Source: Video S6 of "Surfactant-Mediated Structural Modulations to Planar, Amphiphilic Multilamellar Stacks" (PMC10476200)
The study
The authors mix the bilayer-forming phospholipid POPC with one of two zwitterionic, micelle-forming surfactants, DDAPS or the single-chain lysolipid O-Lyso-PC, at different molar ratios. They dry the mixtures on solid supports, hydrate them with water vapour, and study their structure by X-ray diffraction, microscopy and atomic force microscopy. There are no cells or organisms.

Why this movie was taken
It belongs to a set of nine in which dried films (POPC alone, or POPC with either surfactant) meet bulk liquid water instead of vapour. Here a dried 1:1 (molar) POPC:O-Lyso-PC mixture is hydrated by 10 µL of deionized water placed directly on top. Single panel, brightfield, 20X air objective; the methods describe films on borosilicate glass. No dye was added for brightfield, so grey levels show optical contrast only, not composition. Scale bar 20 µm (white, lower right). No clock is printed; the frame interval and the moment of water addition relative to the first frame are not stated.

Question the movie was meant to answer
What happens to the form of a dried 1:1 POPC:O-Lyso-PC film when it is in direct contact with excess liquid water?

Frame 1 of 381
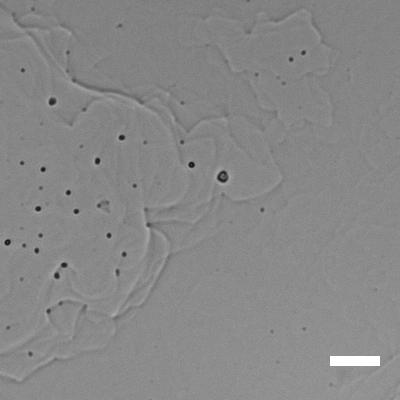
The film combines two zwitterionic lipids that share a phosphocholine headgroup but pack differently. Two-chained POPC is roughly cylindrical and assembles into flat bilayers, while single-chained O-Lyso-PC has a large head relative to its tail and, alone in water, forms highly curved micelles. Drying forces both into a thin solid-supported film, where such lipids generally stack as lamellae with little water between them. Water then hydrates the headgroups and pushes the lamellae apart. POPC alone typically swells into multilamellar bodies, tubes and vesicles. Here, one lysolipid per POPC could soften the bilayers, stabilise curved edges or carry POPC into mixed micelles, so the experiment asks whether the film swells, reshapes or dissolves in excess water.

For now the lipid still lies as a flat, layered deposit: faint scalloped and angular edges overlap like terraces, probably where stacks of bilayers end at different heights. Scattered compact bodies, mostly 1–3 µm across with one ring-like body of about 5 µm, sit mainly on the terraced area; they could be lipid aggregates, vesicles, pits or trapped air. No tubes or large swollen vesicles project from the edges, so extensive swelling has not begun here, although one frame cannot show whether water has already arrived.

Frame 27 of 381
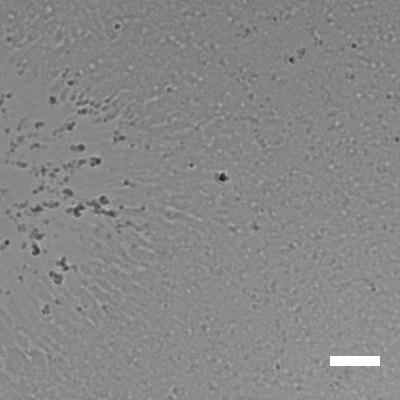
Water has almost certainly just reached the lipid, and the layered film loses its form within about three frames. The terraces stay unchanged through frame 23, so the deposit was probably still dry in frame 1. At frames 24–25 their edges shift and turn ruffled across the whole deposit while the bodies on it stay put, probably because vapour ahead of the drop, or a first thin layer of water, loosens the stacked bilayers. At frame 26 the edges vanish together and the original bodies keep only about a third of their contrast, as expected when water, much closer to lipid in refractive index, replaces air. The lipid may therefore be covered rather than gone. By frame 27 micron-scale granules fill the field, including areas that looked smooth before. O-Lyso-PC probably helps the stacks break up by lowering the cost of exposed bilayer edges, though the drop's shear could also tear the film.

On the formerly terraced area, fragments line up in beaded chains and streaks that fan outward, as expected if spreading water draws out soft lipid; the flow direction is not resolved. Many original bodies keep their positions, so they are probably stuck to the glass. The largest shrinks from about 4.5 to 3.2 µm, so it may have lost a lipid coat or trapped air, although weaker contrast in water also makes it look smaller. The granules could be vesicles or lamellar fragments; mixed micelles would be too small to see, and refocusing may contribute to the texture.

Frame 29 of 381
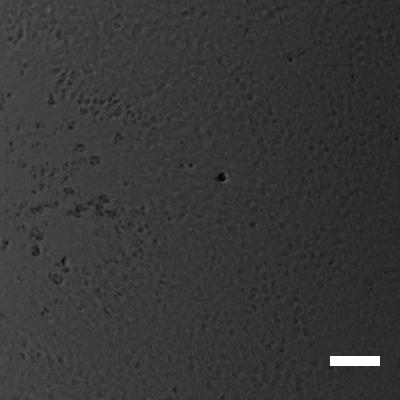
The broken-up lipid keeps rearranging locally, with drawn-out strands giving way to separate granules. In frame 27 fine streaks fan out from the former terraces. By frame 29 most have faded, and rows and arcs of micron-sized granules lie in their place, some bordering a smooth patch. Soft, fluid strands probably bead or retract to reduce their exposed surface, and O-Lyso-PC may make this easier by favouring curved surfaces. A focus shift could also hide streaks and sharpen granules, since texture coarsens across the whole field in frame 28.

The larger chains and the compact particle left from the largest original body hold their positions, so this material still adheres to the glass and no strong flow sweeps it away.

The field-wide dimming in frame 29 is probably light deflected or blocked by the drop or pipette, not lipid gain or loss. It need not mark first contact: in the POPC-only movie of the same set, a blackout also comes several frames after the film has abruptly changed. Here the lipid already looked wetted by frames 26–27, though vapour or condensation ahead of the drop could have begun the breakup.

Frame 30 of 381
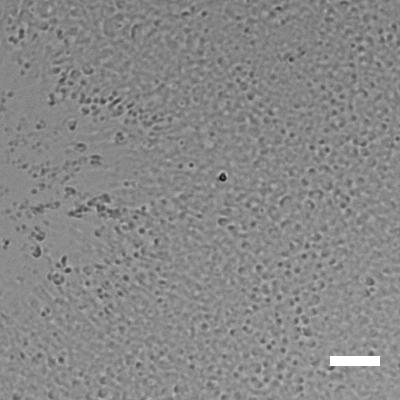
The lipid stays attached and granular as the light returns, and much of it now reads as separate, rounded bodies about 1.5–3 µm across, a few ring-like. That fits hydrated bilayer fragments rounding up or closing into small multilamellar vesicles, which hides their hydrophobic edges from water. Some of these bodies were already faintly present in frame 29, so regained contrast or a focus shift explains part of the change, and growth cannot be claimed.

The dimming reverses within one frame without loss of material, supporting a passing shadow from the drop or pipette. The beaded rows, the compact particle, a separate ring of about 5 µm beside the lower smooth patch and the smooth patches themselves keep their places, so whatever water is present has neither swept away nor visibly dissolved this adherent lipid. O-Lyso-PC may still be leaving as invisible mixed micelles.

Faint streaks show again beside the smooth patches, so dimness hid some of them. Their alignment is nevertheless weaker than in frame 27 and had already dropped in frame 28, before the dimming. Some strands therefore probably did break up into granules, although the granules' growing contrast also masks what remains.

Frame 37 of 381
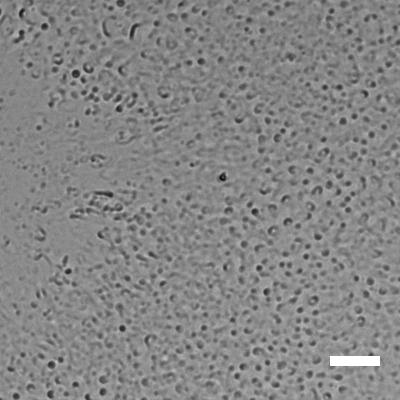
The attached lipid is now rounding up into larger, more distinct bodies, as expected if water is entering between the bilayers and fragments are closing or swelling into multilamellar vesicles. Granules that were faint at frame 30 sharpen gradually. By frame 35 many are compact spheres or rings about 2–4 µm across, with some curved rods and crescents, and they change little after that. Most strengthen in place, so they probably grow from lipid already on the glass rather than arriving by flow. They end up about twice as dense beyond the old terraces as on them, so spreading water may have drawn lipid off the thicker deposit, or lipid there may be harder to see. The crescents could be bent bilayer sheets, short tubes or the visible sides of vesicles.

A focus shift may add contrast, but the compact dark particle near the centre, the remnant of the largest original body, looks unchanged while lipid around it alters unevenly, so focus alone is unlikely.

Beside the smooth patches, beaded rows thin and the separate, roughly 5 µm ring loses its outline, so the adherent lipid is less stable than I said earlier. That lipid may have rearranged, detached, or partly dissolved into mixed micelles, which would be invisible here.

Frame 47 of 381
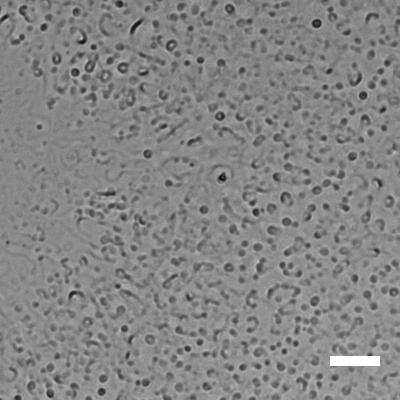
The hydrating lipid is now taking two forms: compact vesicle-like bodies and longer, curved threads. Near the upper beaded cluster, one faint crescent darkens by frame 39, curls into a C by frame 42 and reads as a closed ring of about 4 µm by frame 47. A second crescent, above the compact dark particle, follows a similar course. This supports bent bilayer sheets sealing into vesicles, although a vesicle turning or moving through focus could look alike.

Elsewhere, short rods become wormlike threads, and one arc reaches about 13 µm. These are probably multilamellar tubes swelling out of the remaining film as water enters, with O-Lyso-PC perhaps making the bilayers easier to bend. A round body also emerges in the smooth region, faint at frame 43 and dark by frame 45, so thin or out-of-focus lipid probably remains there.

The bodies also become fewer and larger. Separately visible ones fall by about a fifth, from roughly 920 to 720, while the area they darken rises slightly. Small fragments are therefore probably joining neighbours or fading into them rather than dissolving outright, although individual mergers are not resolved. A faint contour of about 9 µm now surrounds the dark particle, perhaps a membrane lifting around it or an optical halo.

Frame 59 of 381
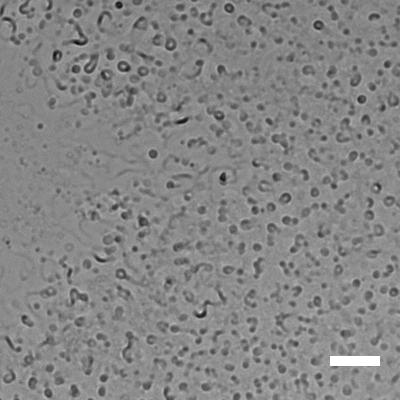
The lipid is now reshaping and consolidating: thin threads contract, thicken and fold, small bodies keep disappearing, and the larger vesicle-like bodies mostly persist. Midway between the upper beaded cluster and the compact dark particle, a faint straight thread of roughly 14 µm shortens and darkens into a spindle of about 6–7 µm by frame 53, then turns slightly. Higher up, a dark rod opens into a small loop, and a narrow ring in the cluster lengthens. These changes fit soft, hydrated multilamellar tubes or sheets retracting and curling, probably helped by O-Lyso-PC's tolerance of curvature, although tilting into focus or turning edge-on could look similar.

The 13 µm arc has lost its continuity, so my earlier picture of threads simply swelling outward was incomplete; it may have beaded, retracted or left focus. The round body in the smooth region shifts about 2 µm while the dark particle stays put, suggesting weak attachment.

Separately visible bodies drop from roughly 720 to 560, but the area they darken falls much less. Fusion, detachment and micellar loss of the smallest could all contribute, with a slow focus drift; the persisting larger bodies argue against wholesale dissolution.

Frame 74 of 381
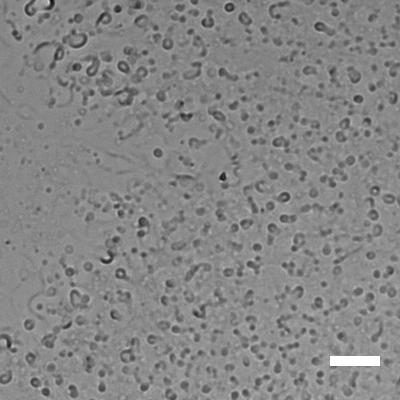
The lipid keeps folding its open, elongated forms into compact, curved ones, while most vesicle-like bodies persist in place. The spindle below the upper beaded cluster shortens and thickens into a crescent of about 4 µm, mostly by frame 67. Farther up, the rod with a small loop opens by frame 71 into a thick crescent about 8 µm wide. Elsewhere a zigzag thread collapses and a short rod curls into a U. Soft multilamellar sheets or tubes are probably bending to reduce exposed edge or stored strain, with trapped water perhaps inflating the larger loops; rotation could mimic some of this.

The faint contour around the dark particle disappears, leaving a short beaded row beside it from about frame 69. That favours a real thin membrane that retracted or beaded over the optical halo I also suggested. The round body in the smooth region drifts another 2 µm, but neighbours largely stay put, so bulk flow is weak. Threads still appear too, including one of about 11 µm among the vesicles, so compaction is not universal.

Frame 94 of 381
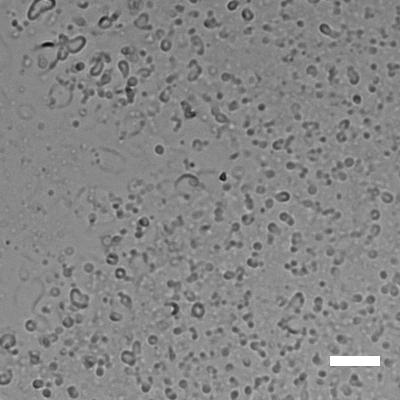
The hydrated lipid is now sealing into closed, hollow-looking bodies, so curling sheets appear to be completing vesicles. The thick 8 µm crescent becomes an elongated bag, and a crumpled V below the dark particle opens into a ring of about 5 µm by frame 87, then holds. Another dark crescent, at the smooth region's lower margin, is nearly closed by frame 94. Beside the dark particle, the beaded row left where the faint contour had been curls into a C by frame 85 and a fine ring of about 5.5 µm by frame 94, so that thin membrane also seems to end as a vesicle. Closing removes exposed hydrophobic edge, though turning could contribute. On the particle's other side, a flat rod bends into an arc about 9 µm wide and curls inward at one end.

Around the smooth patches, faint arcs and streaks become nearly complete ovals about 10–12 µm long. Their pale outlines suggest membranes with fewer bilayers, probably rising from residual thin film and inflating with water. My earlier emphasis on compaction was therefore too narrow: open, water-filled forms grow alongside compact ones. The reverse occurs too, as one thin loop near the beaded cluster is replaced by a dark rod, through collapse or edge-on rotation. The 11 µm thread is gone.

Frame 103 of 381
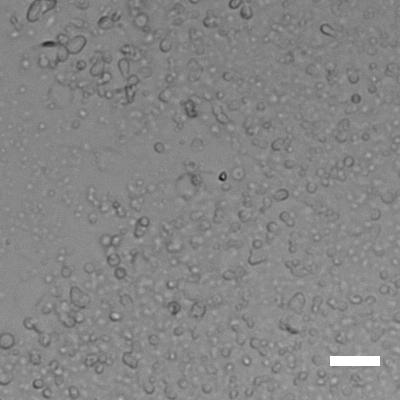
The lipid bodies mostly persist in place, and the abrupt change between frames 97 and 99 is best read as a refocus, not dissolution. Contrast drops across the whole field at once, and many small bodies switch from dark to bright-centred without moving, whereas dissolving lipid should shrink or vanish unevenly.

The new focal plane shows several larger bodies as bags with thin outlines, including those in the upper beaded cluster, which fits bilayer walls around water. The arc beside the dark particle now reads as a faint rounded contour with a compact body at one end. The large ovals around the smooth patches nearly disappear, but I cannot tell collapse from lost focus. My inference that their paleness meant fewer bilayers is therefore weaker.

Slow reshaping probably continues at the new focus: the dark crescent beside the 5 µm ring looks more closed by frame 103, and a bent body above it opens into a clearer V. Membrane curling and edge retraction could explain these changes, as could rotation.

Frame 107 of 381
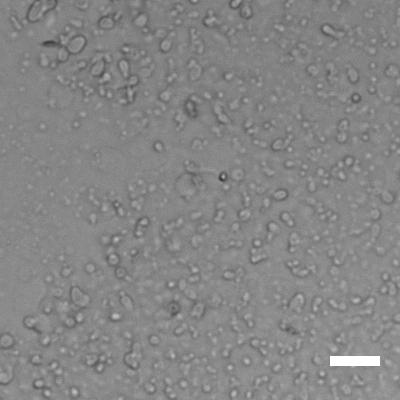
The lipid population is essentially holding its form. Nearly all the change comes between frames 104 and 105, when bodies across the whole field turn bright-centred together without moving, as a second refocus would produce, and little follows.

The new plane does tell us more about structure. Many elongated bodies now read as two or three rounded lobes in a row, and one bag far above and beyond the dark particle shows a second lobe beside its first. They could be touching vesicles, or multilamellar tubes that have pearled, a form known from other lipid systems under tension or curvature stress; O-Lyso-PC could favour it, but no tube is seen beading here. A thin line about 8–10 µm long, already faint at frame 103, runs from the thin-walled bag to the dark particle and is probably a lipid tether or membrane edge.

The "V" now looks like a lobed cluster, so its earlier opening may have been only a focus effect. The persisting bodies again show no wholesale dissolution.

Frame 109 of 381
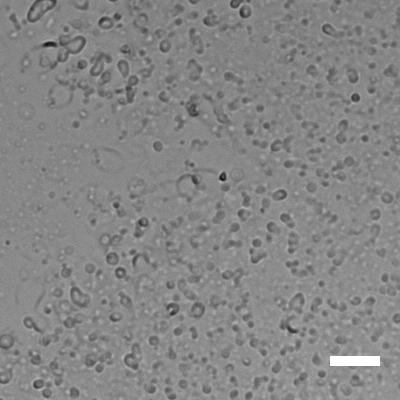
The lipid structures are again holding steady. The bodies pass through low contrast at frame 108 and turn dark together by frame 109 without moving, which indicates another refocus, not new swelling or condensation of lipid.

This plane settles an earlier doubt. Pale ovals about 10–12 µm across show again around the smooth patches, below the beaded cluster and farther down, so their near-disappearance at frame 103 was probably lost focus, not collapse. They stay faint while neighbouring bodies are dark, which again favours thin membranes around water, although a difference in height could contribute.

Many two- and three-lobed bodies keep their lobes at both focal settings, so the lobing is probably real: touching vesicles or pearled tubes. The "V" is different, reading as an open outline at frame 108 and as lobes at frame 109, so its shape remains uncertain. The thin line to the dark particle is now a clear, gently curved strand, supporting a real tether or membrane edge. Wholesale dissolution is still not evident.

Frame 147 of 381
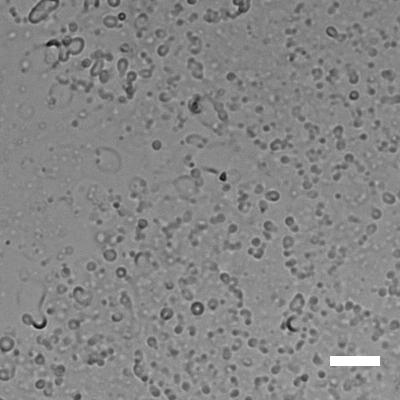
The hydrated lipid is rounding up, and several elongated bodies now break into beads, which strengthens the case for pearling. Far to the side of the dark particle, a body with a continuous tail becomes a ring and a separate beaded fragment by about frame 128, while a nearby angular body becomes three rounded lobes. Soft tubes could be narrowing at necks to relieve curvature stress or tension, perhaps helped by O-Lyso-PC, although thin necks may persist unseen.

The strand to the dark particle shortens into a thicker rod beside it, as a detached tether or membrane edge would when recoiling. At the foot of the pale oval at the smooth region's lower margin, a bent body becomes a dark crescent by frame 128, perhaps lipid gathering along the oval's edge. The oval below the beaded cluster rounds to about 10 µm, consistent with a flexible, water-filled membrane.

Contrast rises briefly around frame 115, probably from focus, but these shape changes outlast it. Most bodies persist, so wholesale dissolution remains unsupported.

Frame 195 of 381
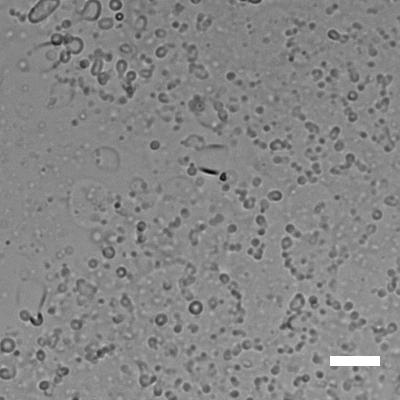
The lipid keeps relaxing locally, and dense bodies and thin, water-filled membranes now seem linked: dark lipid sits along the edges of pale, smooth compartments. The rod beside the dark particle thickens and darkens. Opposite it, across a smooth patch, a faint thread visible by about frame 157 shortens and darkens into a second rod of about 8 µm after frame 171. These could be folded membrane, or a wall turning edge-on, at the rim of a flattened pocket. A pale contour enclosing granules becomes clear from about frame 150 and widens slightly, to about 16 µm or a little more, as thin film inflating with water would.

Some dark forms prove transient. The crescent at the smooth region's lower-margin oval tightens into a hook, and the one beside the lower bag gives way to beads after frame 187. In the upper cluster, a dark cap reads as a ring of about 4 µm by frame 195, through closure or rotation.

Nearby lobes separate into bead chains, consistent with continued pearling. The pale oval next to the dark particle loses its dark outline, but a broader, very faint arc stays there, so lost focus or spreading is likelier than complete collapse. The number of separately visible bodies holds steady at roughly 450, so any micellar loss is limited or invisible.

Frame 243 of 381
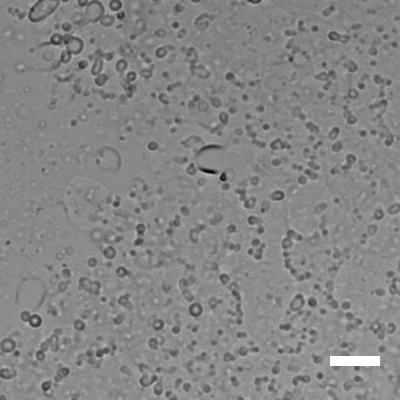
The lipid is closing up around water-filled pockets. The second rod, opposite the one beside the dark particle, darkens and bends from about frame 211. By frame 227 a curved edge nearly links it to the first, making a C around a smooth patch about 10 µm across, open on its far side. This supports both rods being the rim of one pocket rather than separate folds. The membrane there is probably lifting off the glass and turning edge-on, as water seeps under it, or gathering more bilayers.

At the smooth region's lower-margin oval, the hook closes into a ring of about 5 µm between frames 203 and 219, so it probably sealed into a vesicle. The dark streak along that side of the oval outlasts this event and fades only gradually, while the opposite wall darkens slightly. The oval, about 12 µm across, therefore seems to even out its wall, as a retracting fold or a slowly tilting membrane would.

A dense clump above the pocket loosens into separate round bodies. Most others barely change, so reshaping is slow and local, without visible wholesale dissolution.

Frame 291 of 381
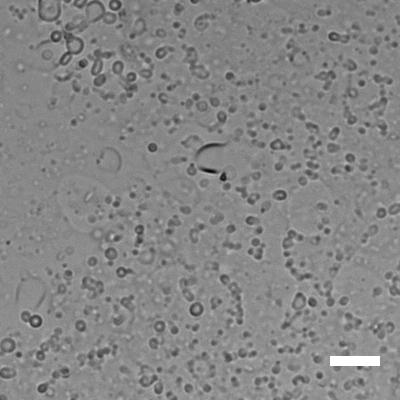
The lipid is still reshaping, but slowly: dense bodies mostly hold while thin membranes continue to spread. The pale contour enclosing granules pushes its outer edge about 2–3 µm farther over the smooth region, reaching about 20 µm in height, and its rim becomes easier to trace. The fine ring of about 5.5 µm that curled up earlier still sits against the dark particle, while a ring of beads around a round centre sharpens in the lower field. Hydrated film is probably still taking up water and inflating, or flattening outward over the glass, though slight focus drift can also bring out such faint outlines.

The C-shaped rim only lengthens slightly at its upper tip and stays open, so my earlier picture of the pocket closing was too strong; its far wall may simply be too thin or flat to see.

At the edge of the field beyond the upper cluster, a large bag swings from tilted to nearly upright, suggesting it is only loosely tethered. This supports rotation as an explanation for some earlier shape changes. The persisting bodies still argue against wholesale micellisation.

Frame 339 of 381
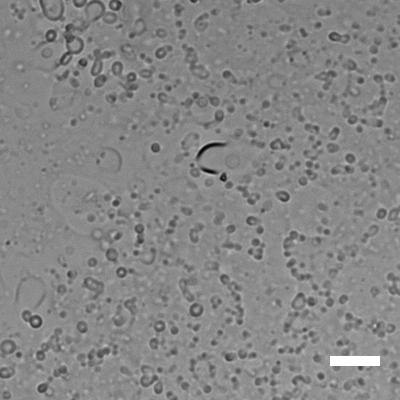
The lipid is still exchanging compact folds for thin, water-filled membranes, while most dense bodies persist. The rim of the C-shaped pocket darkens and thickens gradually along its upper arm, probably as membrane folds there or turns more edge-on, while the arm beside the particle stays as it was. It remains open. The fine ring beside the dark particle drifts about 5 µm toward the pocket's mouth, keeping its outline. It is therefore a mobile vesicle rather than a halo or film around the particle, though its height relative to the pocket is unknown.

The pale contour enclosing granules spreads another 2–3 µm outward, consistent with continued inflation or flattening. Below the upper cluster, a dark crescent gives way to small bodies, with a faint bag outlined nearby, perhaps from unfolded membrane.

In the lower field, two lobed bodies now look like continuous tubes or bags. If this is not rotation, the beading I called pearling can partly reverse. The large bag at the field's edge swings on past upright and now leans the opposite way, confirming loose tethering.

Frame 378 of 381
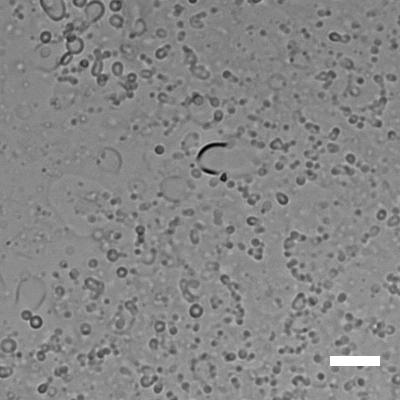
The lipid continues its slow conversion of residual film into thin-walled, water-filled compartments, while most dense bodies keep their form. Just below the C-shaped pocket, where a very faint, broader outline has lingered, a pale, rounded oval of about 11 µm sharpens by frame 378. It is probably a membrane with few bilayers inflating, rounding up or drifting into focus. The contour enclosing granules spreads only about 1 µm farther. The pocket's dark rim barely changes and its far side stays open, but faint edges lead on from both arm tips, so a thin or flat far wall probably completes the pocket.

The fine ring crosses about 7 µm to the upper arm's tip by about frame 365 and is barely visible there by frame 378. It may have left focus, passed behind the rim, fused or ruptured; nothing here distinguishes these. Several small vesicles also shift by 2–3 µm.

Near the movie's end, this film has reorganised into vesicles, lobed bodies and thin compartments. Water has not visibly dissolved it, though micelles would be unseen.

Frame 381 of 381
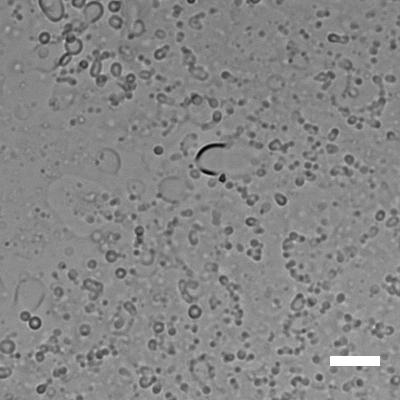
The lipid does not visibly change over these last three frames. Vesicles, beaded chains and thin-walled ovals all shift together by about half a micrometre, which is movement of the whole view rather than of the lipid. The C-shaped rim stays open, and the pale oval below it and the contour enclosing granules keep their outlines, so whatever swelling or folding continues is too slow to show here.

The movie therefore ends with bilayer-like lipid persisting in excess water, mostly near the glass. This suggests that POPC still holds much of the mixture in lamellar structures, with O-Lyso-PC probably making them easier to bend and bead. Some O-Lyso-PC may have left as micelles, but brightfield cannot show that or the composition of what remains. The rim's contrast, far stronger than that of other membranes, is also unexplained: stacked bilayers or an edge-on fold could both produce it.

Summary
POPC, which packs into flat bilayers, shares this film with single-chained O-Lyso-PC, which favours high curvature (PMC7820291). Water entering between stacked bilayers swells them, while the cost of exposed edges and bending drives fragments to curl and close. The frame interval is unknown, so times are frame numbers. Terraced film persists through frame 23, ruffles at its edges by 25, loses most contrast at 26, probably as water covers it, and is replaced by granules by 27. By frames 35–47 the lipid forms compact, probably multilamellar vesicles, crescents and threads. From frame 37 to the 60s, separately visible bodies fall from about 900 to 550 while the area they darken stays similar, so lipid is probably consolidating. Through frame 94 many threads shorten or fold and some crescents become rings, though rotation explains part of this. Changes at frames 97–109 are mainly refocusing. Later the number of bodies holds near 450–490 while some bead and pale, thin-walled compartments appear or widen. A strongly contrasted C-shaped rim develops from about frame 195 and stays open.

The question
The dried film loses its flat, terraced form and becomes a crowded population of separate, mostly micron-sized bodies: round vesicle-like particles, lobed or beaded chains, larger bags and pale ovals. Frames 1, 26, 27 and 47 show the conversion; frames 243 and 381 show that these forms persist. Excess water therefore does not visibly dissolve the 1:1 mixture within the recording. Movies of the same set help to place this. POPC alone does not break into granules when wetted, 1:1 POPC:DDAPS does, and 1:4 POPC:O-Lyso-PC loses its terraces and leaves only scattered particles in view. This fits surfactant aiding fragmentation and excess surfactant removing lipid, but each is one film and one field. The movie cannot show micelles, bilayer number or how the two lipids are distributed, and refocusing and the missing clock obscure rates.

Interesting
1. Lipid builds a dark C-shaped rim beside a compact particle, itself left from the largest body on the dry film. The arm beside the particle is dark by frame 195; the opposite arm's dark area then roughly triples by frame 365. It could be a folded or edge-on multilamellar wall, perhaps pinned by the particle. I am confident it grows, but not of its structure. Dyed-lipid confocal stacks and polarised light could separate a thick stack from a tilted fold.

2. Beads line up in chains and around rounded patches (frames 243 and 381). Pearled tubes, or vesicles gathered along a thin membrane's edge, could produce this. The arrangement is clear; pearling is moderately likely. Fast imaging at fixed focus, across several O-Lyso-PC fractions, would test whether necks connect the beads and whether curvature stress drives beading.

3. A pale contour enclosing granules advances its outer edge by about 8 µm (frames 179–378), growing from about 16 to 21 µm in height, while dense neighbours barely change. It may be a thin membrane inflating or spreading on glass. I am fairly sure of the widening, not the cause. Interference reflection microscopy would show its height; osmolyte should slow inflation.

